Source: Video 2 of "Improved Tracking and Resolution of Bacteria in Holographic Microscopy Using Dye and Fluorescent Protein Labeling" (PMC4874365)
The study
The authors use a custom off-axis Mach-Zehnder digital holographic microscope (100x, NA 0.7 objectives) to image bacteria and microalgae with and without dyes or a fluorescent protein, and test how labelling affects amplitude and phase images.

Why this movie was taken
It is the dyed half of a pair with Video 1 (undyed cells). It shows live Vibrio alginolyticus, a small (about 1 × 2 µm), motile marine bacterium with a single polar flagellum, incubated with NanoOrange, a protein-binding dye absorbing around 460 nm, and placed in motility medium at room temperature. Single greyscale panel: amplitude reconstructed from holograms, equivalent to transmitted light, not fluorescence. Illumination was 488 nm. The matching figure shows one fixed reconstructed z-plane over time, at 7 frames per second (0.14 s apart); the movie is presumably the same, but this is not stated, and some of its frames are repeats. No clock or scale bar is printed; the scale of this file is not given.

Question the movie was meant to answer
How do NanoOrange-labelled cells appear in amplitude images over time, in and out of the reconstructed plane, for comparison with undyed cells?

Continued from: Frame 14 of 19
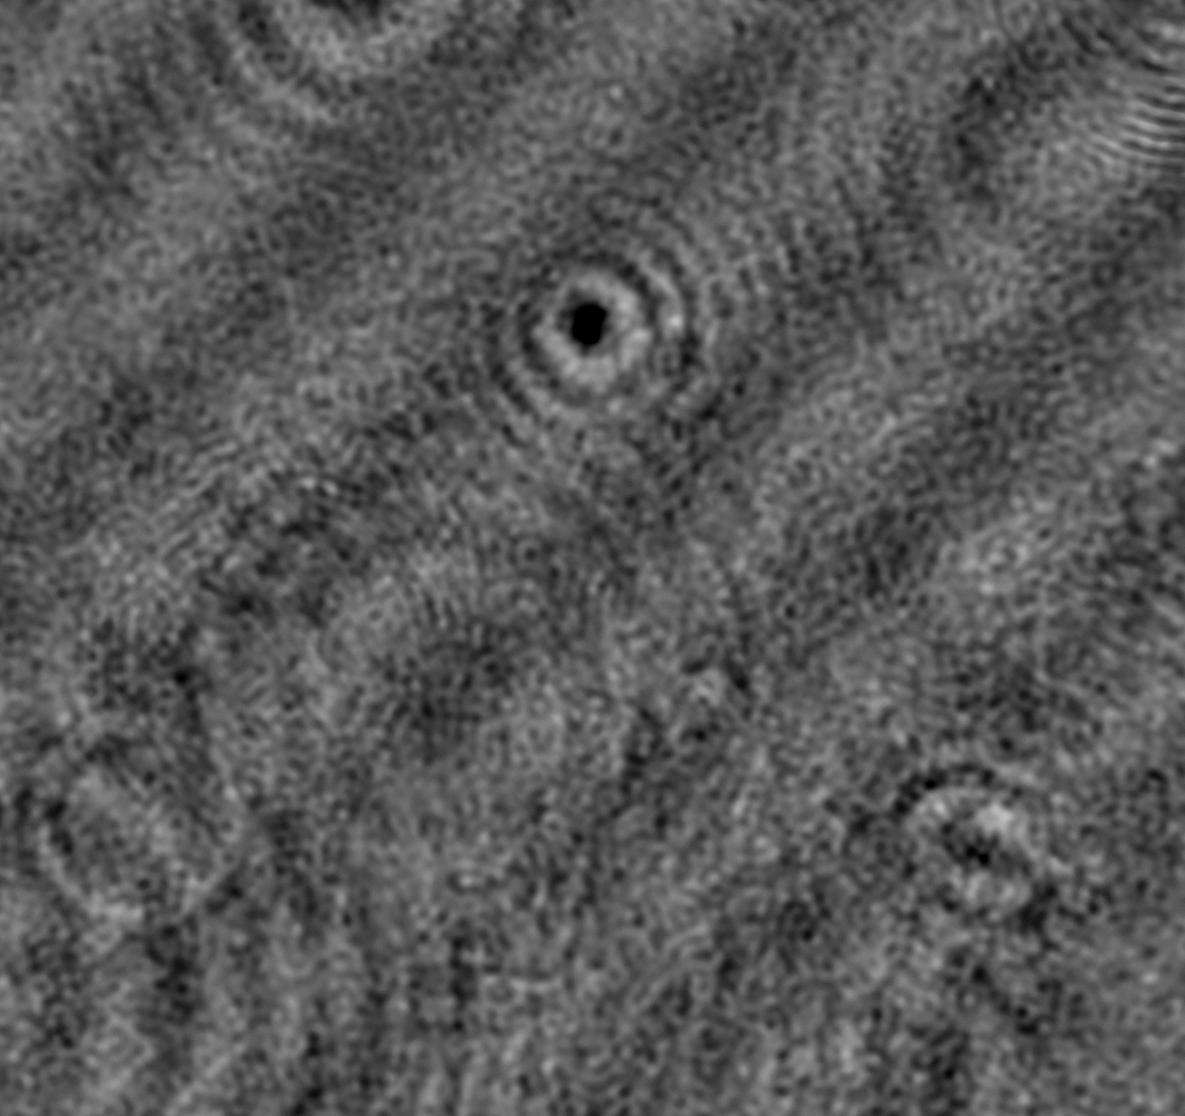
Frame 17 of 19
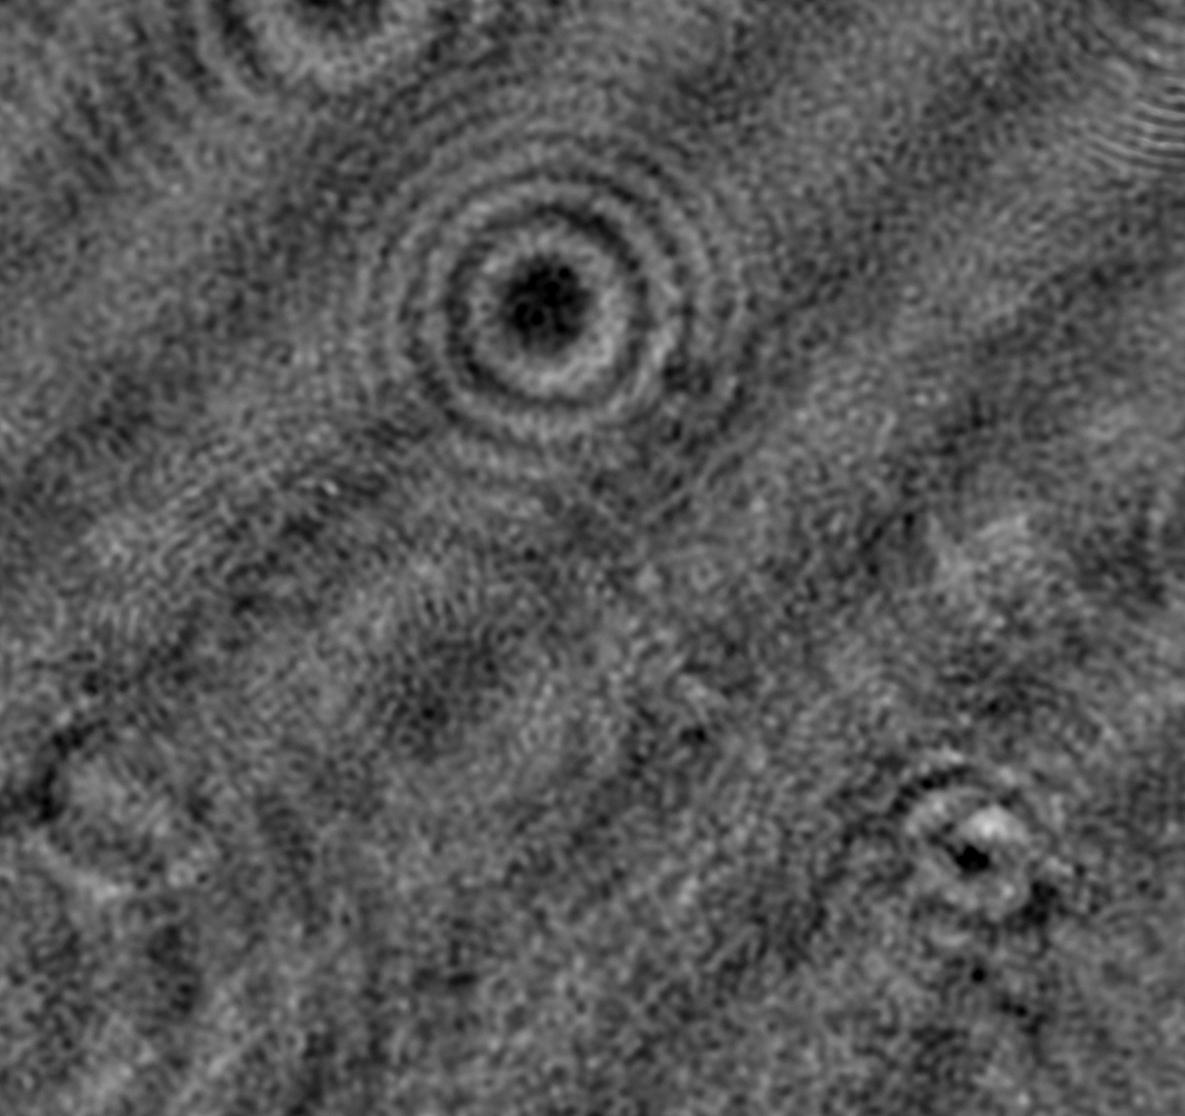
The swimming cell is now heading mostly away from the reconstructed plane, with sideways travel dying away. Its dark core widens by about half and then by about a fifth, nearly doubling overall, and its rings spread at each step, so defocus keeps growing and nothing suggests a return in depth. Meanwhile its sideways path turns from up-and-left to down-and-left, and the last shift is less than half the one before. The cell has probably tilted its swimming axis toward the depth direction while its flagellum keeps driving it. A true slowdown could also explain the shorter shift. An unresolved flick could explain the sharper bend, since in other recordings a flick takes only about 20 ms (PMC4640873).

The core lifts from clipped black to a paler, grainier disc as it widens, so its darkness follows defocus as well as any NanoOrange absorption. The nearly circular rings no longer reveal the rod shape.

The fainter second swimmer travels on down and rightward near the right side by the middle of this interval, then can no longer be made out, probably because it has moved too far from the plane or out of the field. The faint lower-left ring contracts and shifts slightly, perhaps because another scatterer is nearing the plane. The lower-right cell stays in place while its bar condenses into a spot beside a bright lobe, again consistent with rocking.

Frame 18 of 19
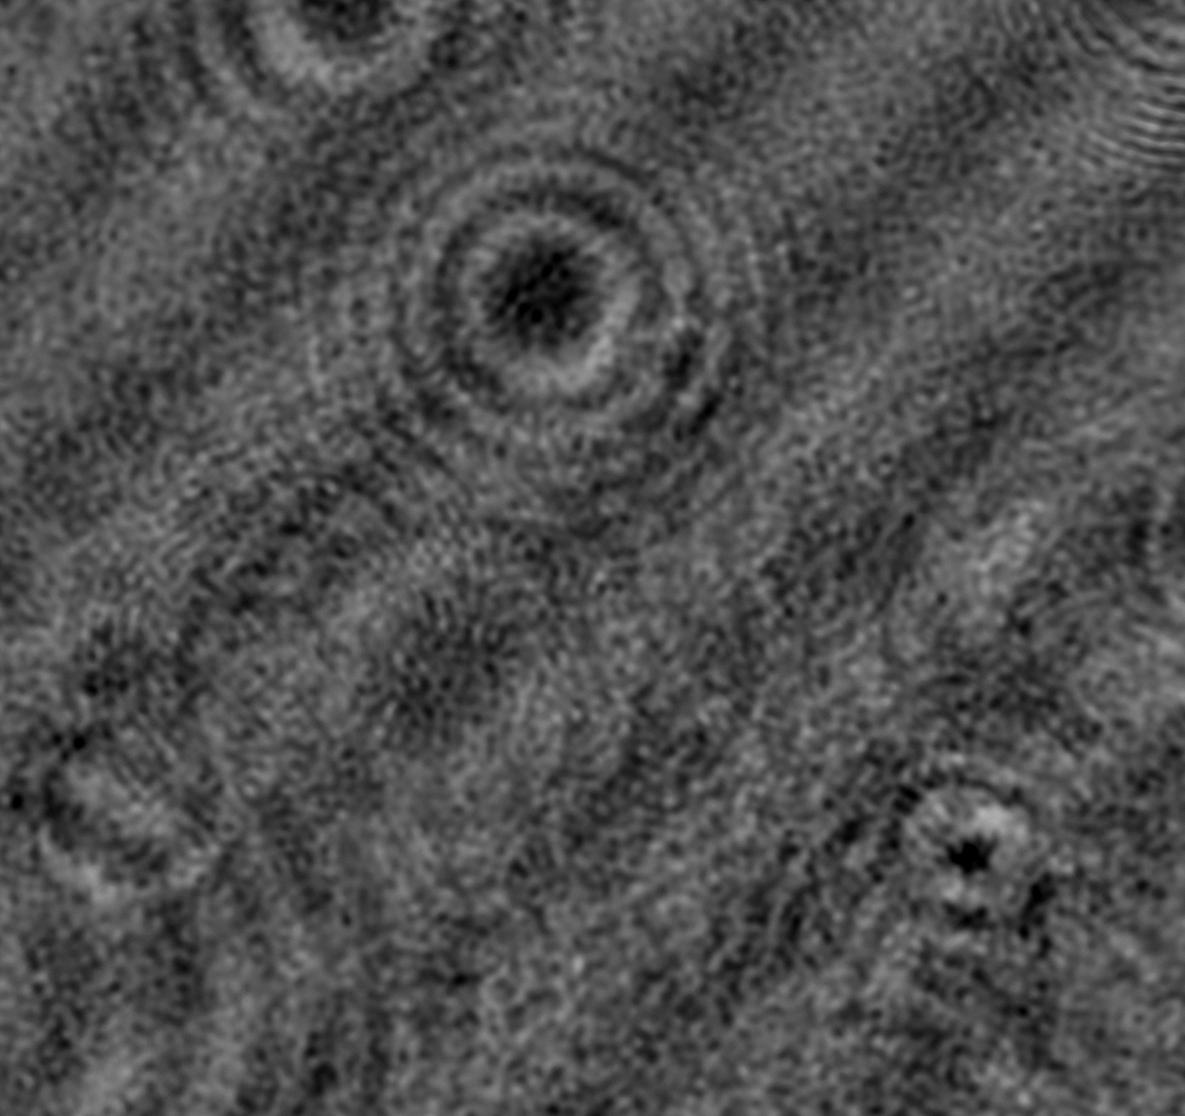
The swimming cell keeps moving away from the reconstructed plane, and its run is now directed almost entirely in depth. Its dark core widens by roughly a sixth and its rings spread and fade, while its centre shifts only slightly, up and a little left, by much less than the core's width. This small shift supports a swimming axis tilted along depth over a simple slowdown, because a cell that had stopped should keep the same defocus. The slower widening need not mean weaker flagellar thrust: ring width typically grows less than in proportion to depth, and the square of the ring radius rises almost as much as in the previous step, as a roughly steady depth speed would give. The slight downward bend I noted before has not continued, so it may have been wobble or centring error rather than a flick.

The core stays dark but becomes more diffuse, so defocus still prevents a separate reading of NanoOrange absorption.

The lower-right cell remains in place with its dark spot while the adjoining bright lobe weakens, compatible with slight rocking. The lower-left scatterer barely changes, so its approach to the plane is not confirmed.

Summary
*Vibrio alginolyticus* swims by rotating one polar flagellum. From other work, sodium influx powers the motor. Six of the 19 frames repeat the one before, in a pattern that fits 7 images per second played at 10, so times here count the 13 distinct images at 0.14 s each.

One cell made a sustained three-dimensional run. From frame 1 (0 s) to frame 10 (about 0.9 s), its wide rings tightened into a compact, elongated bright body as it travelled obliquely toward the reconstructed plane. It probably crossed between frames 10 and 11 (0.9–1.0 s). By frame 13 (1.1 s) its core had turned dark, and by frame 18 (1.7 s) the core had broadened while sideways travel nearly stopped. The path curved throughout, and the cell probably ended up swimming mostly along depth. No reversal was visible, although a flick between frames cannot be excluded.

A second, fainter object swept in from the top edge and down the right side in frames 13–15 (1.1–1.4 s), probably another swimmer far from the plane. Neighbouring scatterers shifted much less, so bulk flow did not carry the swimmers. The lower-right body, probably an attached cell, stayed in place while its pattern changed. The flagellum was never resolved.

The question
The movie answers this partly. NanoOrange-incubated cells are visible in amplitude on both sides of the plane. The swimmer shows broad rings when far away (frames 1 and 5), a compact bright body with a dark halo near focus (frame 10), and a dark core with spreading rings beyond it (frames 13 to 18). The lower-right cell keeps a small, changing dark pattern throughout.

The swimmer's inversion from bright to dark is mainly what a phase-shifting body does. An undyed swimmer in Video 1 likewise goes from a compact bright body to a faint ringed patch and then a dark core, so the dye is not needed for it. Absorption cannot be separated from defocus here: the moment of best focus was missed, and the dark core is clipped to black in frames 13–15. Each movie's display range also differs, so whether dye improves visibility needs unscaled amplitudes from dyed and undyed cells at matched depths.

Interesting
1. The swimmer's path curves, then turns toward depth (frames 4–18), with no reversal seen in about 1.7 s. In other recordings, intervals between motor switches most often last about 0.2 s (PMC4640873), so a brief switch could be hidden between images. Drag near a surface, body wobble or an unresolved flick could cause the curve. I am fairly confident of the curve but not of its cause. Reconstructing all depths at a higher frame rate, with chamber walls located, would test it.

2. The lower-right cell stays in place while its dark pattern alternates between bar and spot. It may be tethered and turned by its own motor, or merely rocked by Brownian motion. Confidence is low, because depth changes or overlapping fringes could mimic turning. Fast phase imaging with and without phenamil, which stops the *Vibrio* sodium motor (PMC4778876), would help.

3. One object clearly swims and a faint second one probably does; the small ring, bright spot and lower-left ring only drift slightly. Non-swimming cells could reflect natural variation, damage or dye effects, but some objects may be debris; the undyed Video 1 also has objects that stay put beside a swimmer. Confidence is low from so few. Counting motile fractions with and without NanoOrange, alongside a viability stain, would test this.

